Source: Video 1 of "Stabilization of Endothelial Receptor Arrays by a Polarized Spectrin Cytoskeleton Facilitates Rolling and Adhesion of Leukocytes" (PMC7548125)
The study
The authors use cultured human endothelial cells, mainly the immortalized umbilical vein line RF24, to ask how the membrane-associated cytoskeleton and the transmembrane protein CD44 relate to the behaviour of adhesion receptors that capture leukocytes. They use single-particle tracking, gene silencing, drugs and flow assays.

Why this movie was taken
It belongs to the basic description of how CD44 moves, apparently in cells without gene silencing. Single CD44 molecules on the apical (lumen-facing) membrane are sparsely labelled with biotinylated anti-CD44 Fab fragments and streptavidin-655 quantum dots, and should appear as bright spots on a dark background. One greyscale panel, with no printed labels, clock or scale bar. Quantum-dot recordings were made at 37°C with a 100x objective at 33 Hz, for 30 s in the related figure; this file has 315 frames, so its exact timing is uncertain. The supplied caption is only "Video 1", so the label and any TNF-α treatment are inferred or unknown.

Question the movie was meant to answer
How do individual CD44 molecules behave over time on the apical membrane of endothelial cells?

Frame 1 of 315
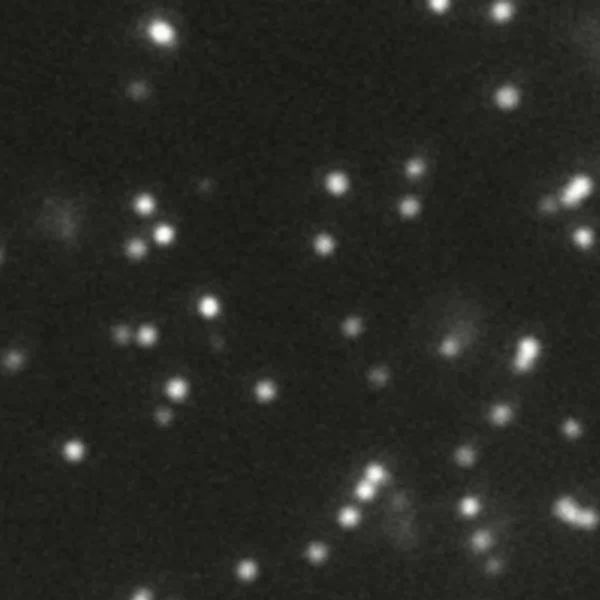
Each spot is probably one quantum dot bound through a biotinylated Fab to a CD44 molecule on the lumen-facing membrane of an endothelial cell; the unlabelled CD44, membrane and cortex stay dark. CD44 crosses the membrane once. In other work its outer domain binds hyaluronan in the glycocalyx, while its short cytoplasmic tail can bind ERM proteins and ankyrin, which link it to cortical actin and spectrin. A free receptor should diffuse through the lipid bilayer, whereas a tethered or corralled one should stay local, and CD44 anchored to actin could in turn act as a "picket" that hinders its neighbours. The movie will follow these molecules to show which behaviour dominates and whether it switches.

For now, about 40 labelled receptors lie scattered over the membrane, mostly well separated, so the labelling is sparse enough to track individuals. Several sit in close pairs or short rows, and a few merge into elongated spots. These could be CD44 molecules sharing a membrane domain or actin-rich structure, or chance neighbours, since blur hides their true separation. Differences in brightness cannot be read as receptor number, because quantum dots blink and focus varies; the faint hazy patches are probably out-of-focus label. One frame cannot tell mobile from anchored CD44.

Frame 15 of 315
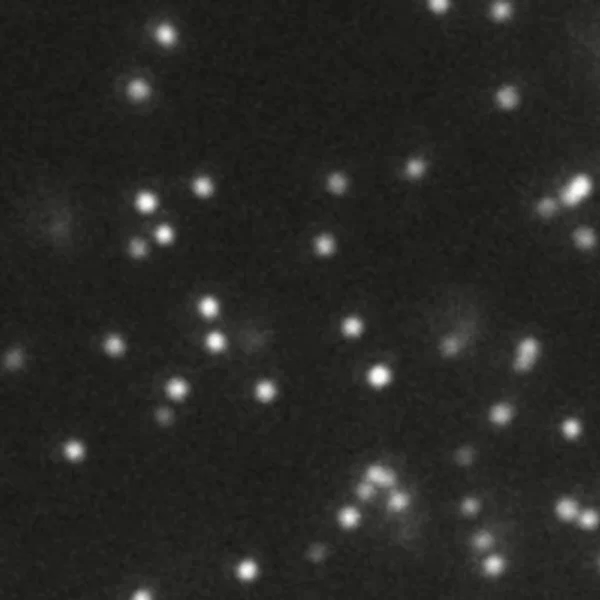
Most labelled CD44 molecules stay essentially in place over these 14 frames (about 0.4 s if playback is at the 33 Hz acquisition rate), as expected if they are tethered to the cortex or held in small confinement zones. So short a stretch cannot separate those options from slow diffusion or from label stuck to the surface.

A few receptors do shift. The clearest is the left member of a close pair: it holds its place until about frame 10, then moves by roughly half a spot width as its partner dims and disappears. This may be CD44 slipping out of a transient confinement, but one short displacement is weak evidence for switching.

The many brightness changes are probably quantum-dot blinking: several faint spots brighten where they already sat, and one of a vertical pair goes dark, so these are not receptors arriving or being internalised. A brief diffuse patch near the centre-left pair may be out-of-focus or unbound label.

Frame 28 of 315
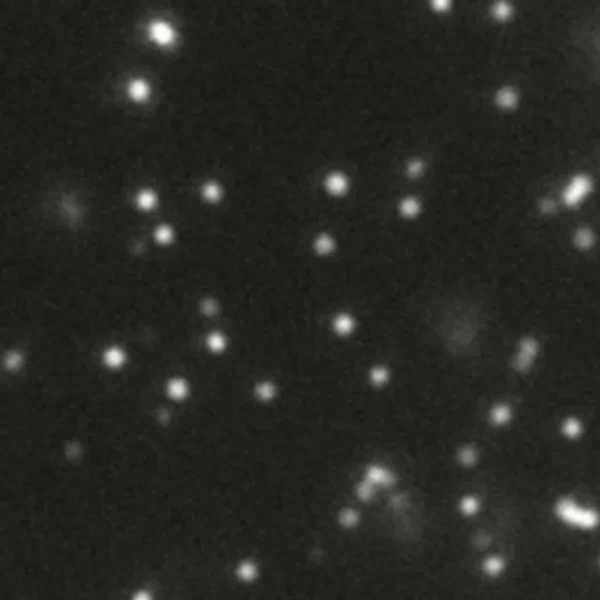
CD44 on this membrane now looks like a mixed population: most labelled molecules remain held in place while at least three move locally, over about 0.4 s if playback is at 33 Hz. One receptor in the upper-left group stays put until about frame 24, shifts by nearly half a spot width by frame 26, then stays at its new position through frame 28. This resembles a hop between confinement zones or brief release from a cortical link, though one small step could also be chance diffusion. By contrast, a receptor at the left drifts gradually in one direction by about half a spot width, and another near the centre wanders and ends slightly displaced. Their close neighbours stay fixed, which argues against stage drift or whole-cell movement.

A spot appears below a stationary receptor at about frame 24 and brightens in place, probably a quantum dot blinking on. The lower-right pair probably merges because another dot lights between its members; clustering is not established.

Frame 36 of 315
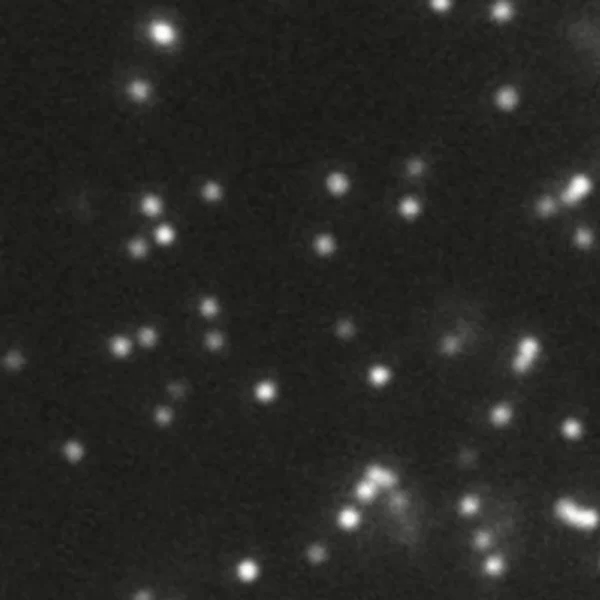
CD44 remains mostly held in place over these 8 frames (about 0.24 s at 33 Hz), with movement confined to a few molecules. The left-side receptor, which had been drifting away from its first site, now turns back: it recovers about half a spot width, mostly between frames 29 and 31, then stays near that position through frame 36. The reversal favours local diffusion over directed transport, and the pause could be brief capture by a cortical tether or a corral wall, though one short track cannot exclude chance. A receptor in the upper-left group instead creeps toward its neighbour from about frame 32, ending roughly a third of a spot width away, while that neighbour stays put. The approach shows local mobility, not binding between the two.

New neighbours beside both moving receptors probably reflect blinking: each was already faintly visible at the same place at frame 28. Several fixed receptors dim likewise, giving no evidence of internalisation. Apparent crowding is therefore a poor measure of CD44 clustering here.

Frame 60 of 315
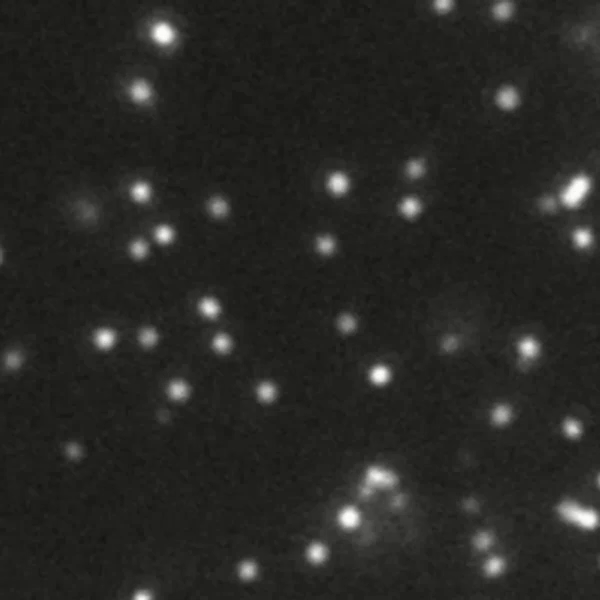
CD44 again splits into a held majority and a mobile minority, and one receptor now seems to switch from held to mobile over these 24 frames (about 0.7 s if playback is at 33 Hz). It sits just right of the upper-left trio, stays fixed through about frame 55, then moves about two-thirds of a spot width by frame 60. That timing suits release from a cortical link or escape from a membrane corral, though single-track evidence cannot tell these apart. The left-side mobile receptor does the reverse: it travels almost a full spot width away from its fixed partner by about frame 48, then slows sharply, as if recaptured, and drifts slightly back.

The trio's upper receptor wanders back and forth before moving away after frame 52, so proximity to its neighbour did not become lasting binding. Another, near the centre-left, creeps about a quarter of a spot width. Neighbours of these receptors hold still, so the motion is molecular. Repeated in-place flickering, as in the pair below, is probably blinking.

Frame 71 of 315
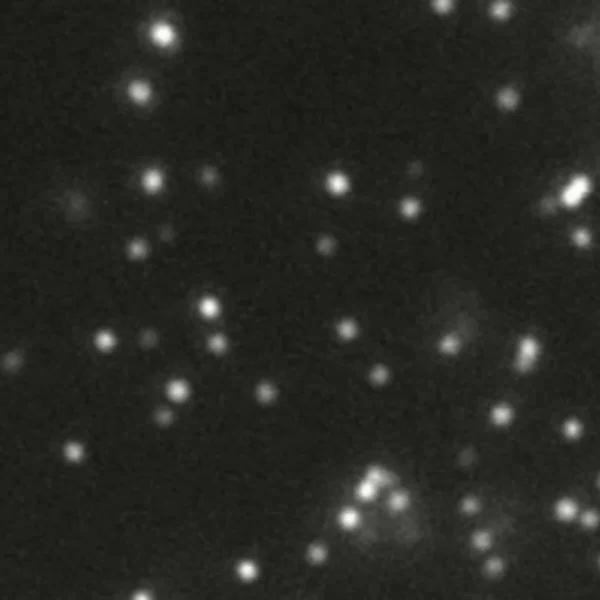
CD44's mobile minority keeps exploring while most labelled receptors stay held, over about 0.3 s if playback is at 33 Hz. The receptor right of the upper-left trio, which began moving after frame 52, has now gone about 1.3 spot widths further, so its release was more than a single small hop. It fades out around frame 64 and reappears already displaced at frame 65. This is probably the same molecule moving while its dot blinked, though the gap leaves its identity slightly uncertain. It then slows near frames 67 to 69, hinting at brief re-confinement, before shifting sideways.

The trio's upper receptor jitters back and forth within a small zone until frame 69, then jumps about two-thirds of a spot width by frame 71. That pause-then-jump pattern fits escape from a membrane compartment or loss of a cortical tether, but chance diffusion remains possible. Its lower neighbours hold position, one only dimming in place. The lower-right chain splits and re-forms repeatedly, supporting a blinking dot between fixed members.

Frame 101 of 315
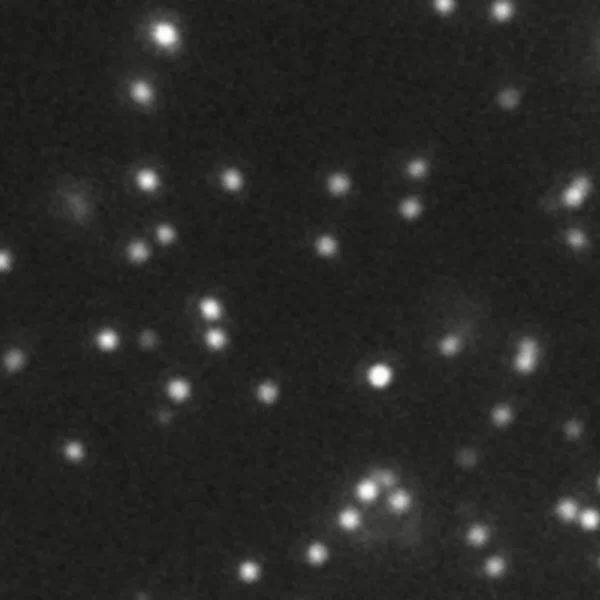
CD44 receptors keep alternating between slow local exploration and sudden displacement, while most labelled neighbours stay held (about 0.9 s if playback is at 33 Hz). The receptor right of the upper-left trio creeps only slightly until frame 81, jumps nearly a spot width by frame 86, moves about half a width more by frame 96, and is then fixed through frame 101. This repeat of slow, fast and arrested phases in one molecule supports intermittent confinement, probably by cortical tethers or membrane corrals, though five still frames could yet be chance.

The trio's upper receptor settles after its earlier jump, barely moving from about frame 87. The lower member of the pair below steps about a quarter spot width toward its partner by frame 76, then holds, which looks like recapture at a new site. A receptor at the left edge seems to slide into view after frame 81.

The trio's lower two flicker alternately in place, and a central spot goes dark then briefly returns, as expected for blinking rather than internalisation.

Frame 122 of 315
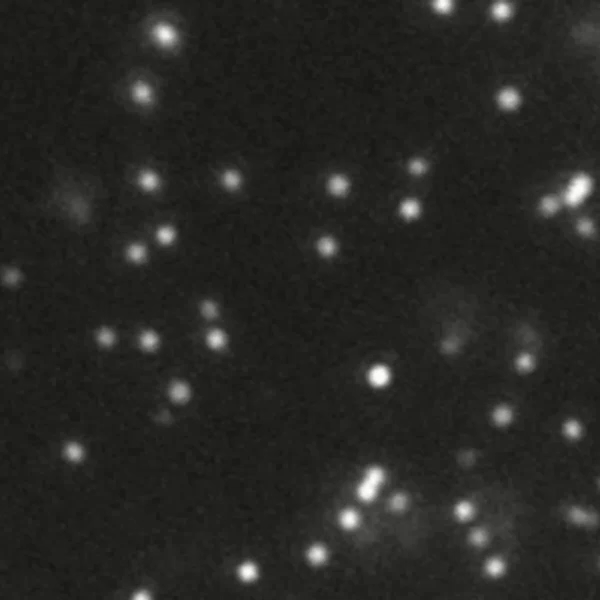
CD44's mobile minority is now best represented by two receptors at opposite margins of the field, while almost all others stay held (about 0.6 s if playback is at 33 Hz). The left-edge receptor, which only seemed to slide into view earlier, keeps travelling inward in small steps and ends about three-quarters of a spot width away, confirming real lateral motion. At the right, the receptor below the elongated spot shifts by frame 108, pauses through about frame 115, then steps outward by frame 119 and partly back by frame 122. This pause and reversal resemble diffusion within a leaky compartment more than directed transport, though one short track cannot exclude chance.

The upper member of the right-hand vertical pair separates from its fixed partner by frame 105, but this could be a hop or one dot blinking off as another lights nearby. The receptor newly visible in the lower right brightens in place from frame 108, and one left of centre vanishes without moving first, so blinking is likelier than delivery or internalisation.

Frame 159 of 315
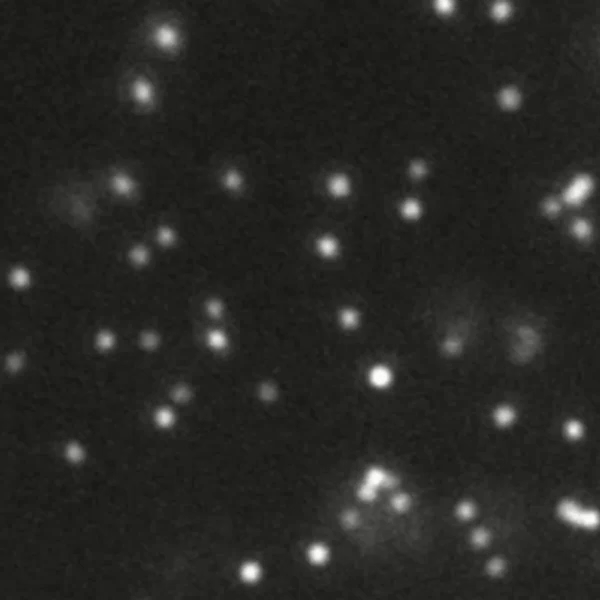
CD44's trio-top receptor switches back from held to mobile over about 1.1 s (if playback is at 33 Hz), while most labelled neighbours stay held. After settling near frame 87, it keeps its place through frame 136, then first moves about half a spot width toward its two former neighbours by frames 141-144, turns, recrosses its starting position by frame 148 and heads outward, ending about one spot width away on the far side by frame 159. A long arrest followed by a wandering exit strengthens the case for reversible confinement, probably by cortical tethers or corrals. The turn argues against directed transport. Its two lower neighbours barely move, so it acts independently of them, and approaching them did not lead to binding.

The left-edge receptor advances only about a third of a spot width, stepping partly back around frame 153, which favours slow diffusion over directed transport. The right-hand receptor below the elongated spot returns inward by frame 125 and mostly stays there, as expected inside a small compartment.

A receptor in the lower right vanishes at frame 147 and returns in place by frame 159, showing that disappearance here need not mean internalisation.

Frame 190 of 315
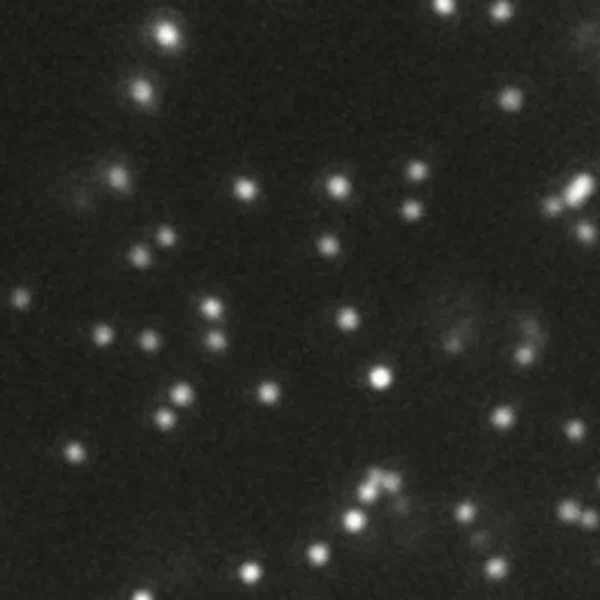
Most labelled CD44 remains held, but three receptors make clear displacements, over about 0.9 s if playback is at 33 Hz. The widest wanderer is the former top member of the trio: it moves outward by about three-quarters of a spot width by frame 164, comes back by more than a full width by frame 186, then turns outward again by frame 190. Such reversals fit diffusion over a limited patch of membrane, not directed transport. The receptor above and to the right of the upper-left close pair does the opposite. It stays fixed through frame 185, then moves roughly two-thirds of a spot width in two quick steps by frame 190, as if leaving a membrane corral or losing a cortical tether.

The upper receptor at the left margin moves quickly by frame 164, is dark at frame 169, then reappears near the same place and moves on more slowly. The blink leaves its identity slightly uncertain. The left member of the pair to its lower right drifts toward its partner, then turns back by about a third of a spot width, suggesting local exploration inside a small compartment. Its partner goes dark and returns in place, again probably blinking rather than internalisation.

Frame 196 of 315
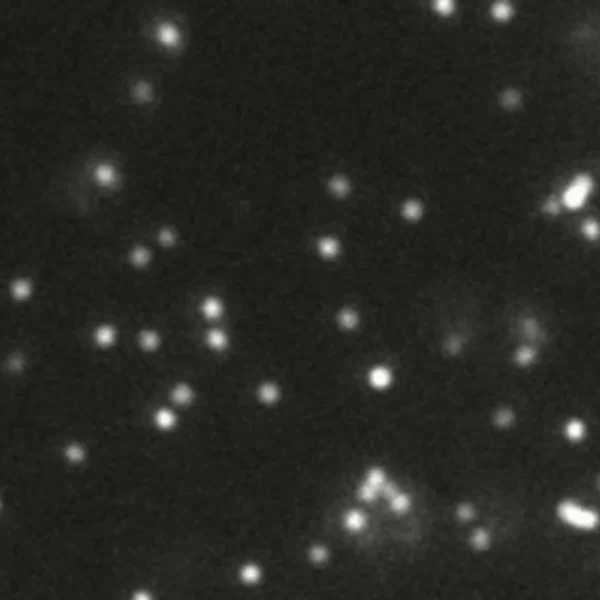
CD44 stays mostly held over these 6 frames (about 0.2 s if playback is at 33 Hz), while a few molecules explore locally. The receptor above and to the right of the upper-left close pair, probably the one that jumped by frame 190, shifts about half a spot width further by frame 192, changes direction, and is dark at frame 196. Its continued motion suggests it had not been immediately recaptured, but whether it blinked or left the focal plane is unclear. The receptor above the same pair jitters until frame 195, then steps about half a spot width by frame 196, as in escape from a corral or chance diffusion. One at the left margin shifts gradually, then nearly stops from frame 194.

In the lower cluster, one dot fades as another brightens beside it; both are visible at frame 191, so this is probably alternating blinking between neighbours, not a receptor moving. The lower-right pair's bright fusion likewise does not establish clustering.

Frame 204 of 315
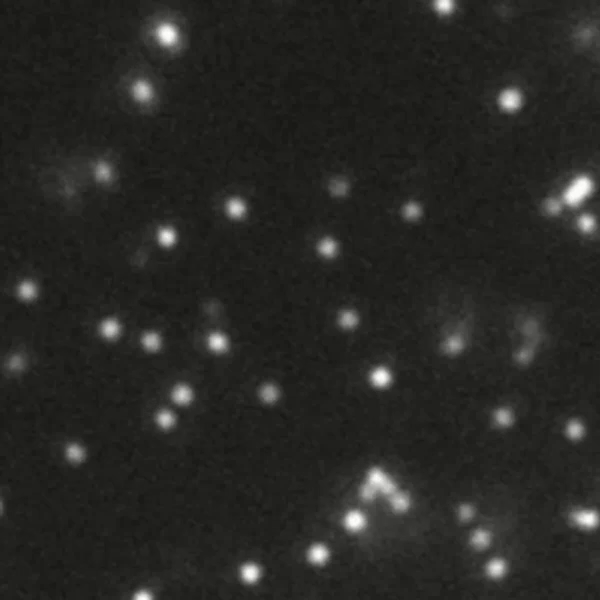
CD44's mobile minority keeps moving in small local steps while most receptors stay held, over about 0.24 s if playback is at 33 Hz. The receptor above and to the right of the upper-left close pair, dark at frame 196, probably reappears at frame 197 and then barely moves through frame 204. If it is the same molecule, it had blinked and is now confined again, perhaps by a cortical tether or membrane corral; the gap leaves its identity uncertain.

The left member of the horizontal pair below moves toward its partner until about frame 200, then turns and moves perpendicular to that path, about a third of a spot width overall. Such turning favours local diffusion over directed transport. The receptor at the left margin creeps inward by about a quarter spot width, so its earlier pause was brief.

A receptor at upper right goes dark and returns in place by frame 203, and the lower-right elongated spot shortens abruptly at frame 201; blinking is likelier than internalisation or cluster breakup.

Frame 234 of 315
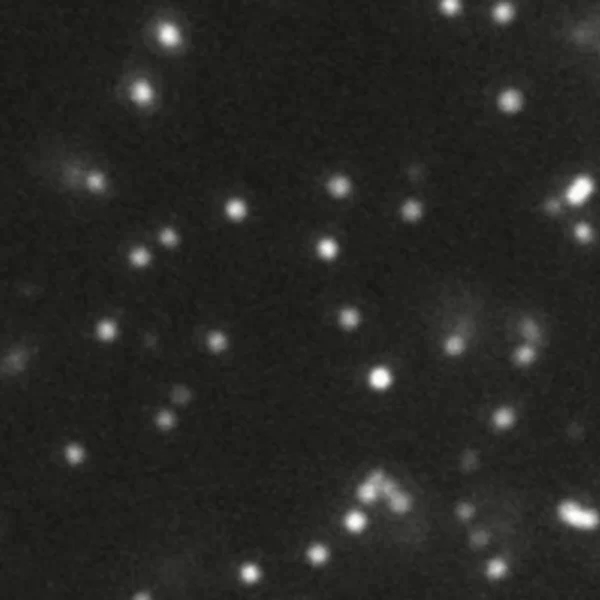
Most labelled CD44 still stays held, and one mobile receptor is arrested, over about 0.9 s if playback is at 33 Hz. The receptor beside the hazy patch at upper left, once the top of the trio, moves about half a spot width, turning on the way, until about frame 214. It then stays put through frame 234, hardly moving more than its held neighbours. Twenty frames (about 0.6 s) of such stillness are not expected from a molecule still diffusing at its earlier pace, so this is probably real capture, by a cortical link or a very small corral. The receptor below the elongated spot at the right margin moves outward by frame 219, returns by frame 229, then shifts again. Repeated excursions around one region support a leaky compartment, although a short diffusing track could look similar. At the upper edge, one receptor holds until frame 229, then steps about a quarter of a spot width.

The lower-right elongated spot shortens and lengthens repeatedly as its inner member fades and returns in place, so blinking explains this better than CD44 clustering or dispersal. A receptor above it goes nearly dark and recovers at its old site by frame 219, again giving no evidence of internalisation.

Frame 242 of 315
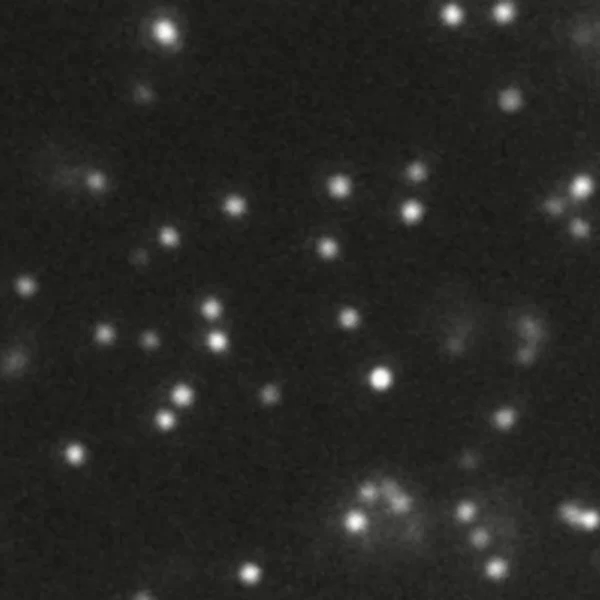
CD44's held majority stays in place over these 8 frames (about 0.24 s if playback is at 33 Hz), and only two receptors move clearly. The one at the upper edge, which stepped just before frame 234, shifts slightly sideways by frame 237, pauses through frame 239, then moves inward by about a third of a spot width by frame 241. Renewed movement after such a brief pause suggests it is exploring a loose compartment rather than being firmly tethered, although chance diffusion is possible. Near the left margin, a receptor barely visible at frame 234 brightens close to the same site, then from about frame 237 creeps roughly half a spot width by frame 242, as in slow diffusion.

Most other changes look like blinking. A neighbour lights above a held receptor at frame 237 and stays there, while one near the lower edge vanishes by frame 239 without moving first. The top member of the lower cluster flares and fades, and the elongated spot at the right margin becomes compact by frame 241, so neither shows CD44 assembling or dispersing.

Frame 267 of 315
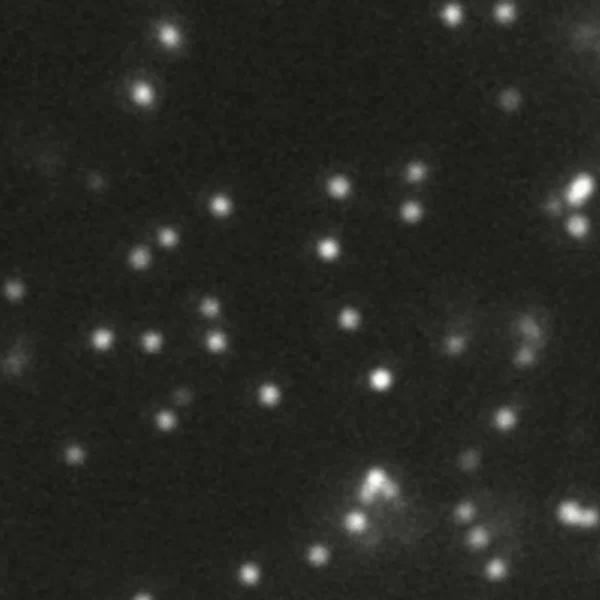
One CD44 receptor makes another pause-and-jump over about 0.8 s (if playback is at 33 Hz), while most labelled neighbours stay held. The receptor above and to the right of the upper-left close pair, nearly still since about frame 198, steps about half a spot width at frame 244, turns, crosses a little more than a full width by frame 249, comes part of the way back and is fixed from frame 252 through 267. Its image is elongated at frames 246 and 250, probably because it moved during the exposure. While fixed it scatters no more than held neighbours, too little for a molecule still diffusing at its earlier pace. This supports recapture by a cortical tether or a very small corral, which the movie cannot tell apart.

The left member of the horizontal pair below approaches its fixed partner until about frame 259, then turns back, as in local exploration without lasting binding. The left-margin receptor wanders outward by about half a spot width, reversing its earlier inward travel, which argues against directed transport.

Several receptors switch off and return in place, and the lower cluster changes shape as its members flicker, so blinking remains likelier than internalisation or regrouping.

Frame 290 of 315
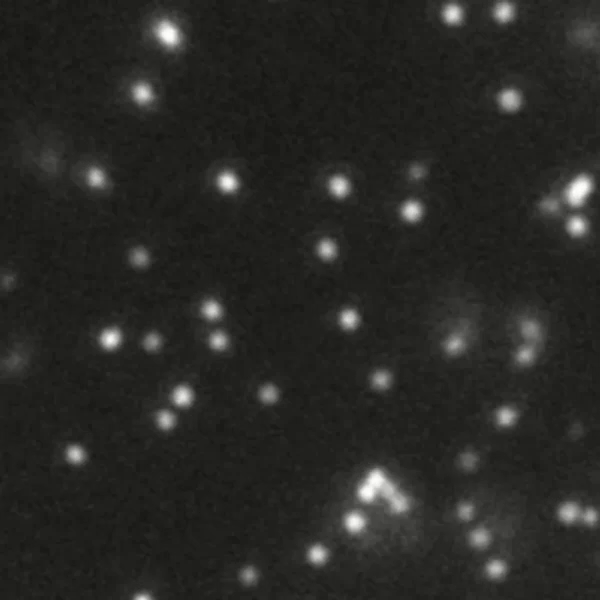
The most mobile CD44 receptor is released again over about 0.7 s (if playback is at 33 Hz), while most labelled neighbours stay held. This receptor, above and to the right of the upper-left close pair, keeps the site it reached near frame 250 until about frame 275. It shifts about two-thirds of a spot width by frame 279, steps partly back by frame 282, moves outward again by frame 286, then nearly stops about one spot width from its start. The reversal favours random diffusion over directed transport, and the renewed arrest fits a reversible cortical tether or a leaky corral, though a chance pause remains possible.

The left-margin receptor wanders one way until frame 275, then turns back outward and dims. The left member of the horizontal pair again drifts about a third of a spot width toward its fixed partner.

The close pair's right member vanishes by frame 290 without moving first, while several faint receptors brighten in place, so blinking remains likelier than internalisation or delivery.

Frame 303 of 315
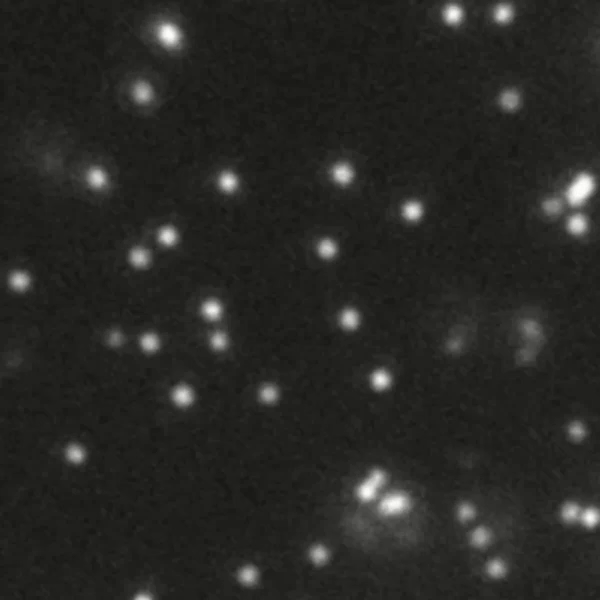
CD44's held majority stays put over about 0.4 s (if playback is at 33 Hz), while one clear mover follows a curved path. The receptor in the upper centre of the field stays put until frame 292, creeps one way through frame 299, dimming on the way, then turns partly back sideways and ends about half a spot width from its start. The turn favours local diffusion within a loose corral over directed transport, though random diffusion would look similar.

The left-margin receptor goes dark, relights by frame 301 and lies about half a spot width further inward by frame 303. This continues its wandering if it is the same molecule, which the gap leaves uncertain.

The right member of the upper-left close pair, dark at frame 290, relights at frame 299 just as its partner goes dark. Both are visible at frame 301, so this is alternating blinking, not one receptor jumping. The lower cluster also changes shape as its lower-left member fades and its right arm brightens, giving no evidence of regrouping or internalisation.

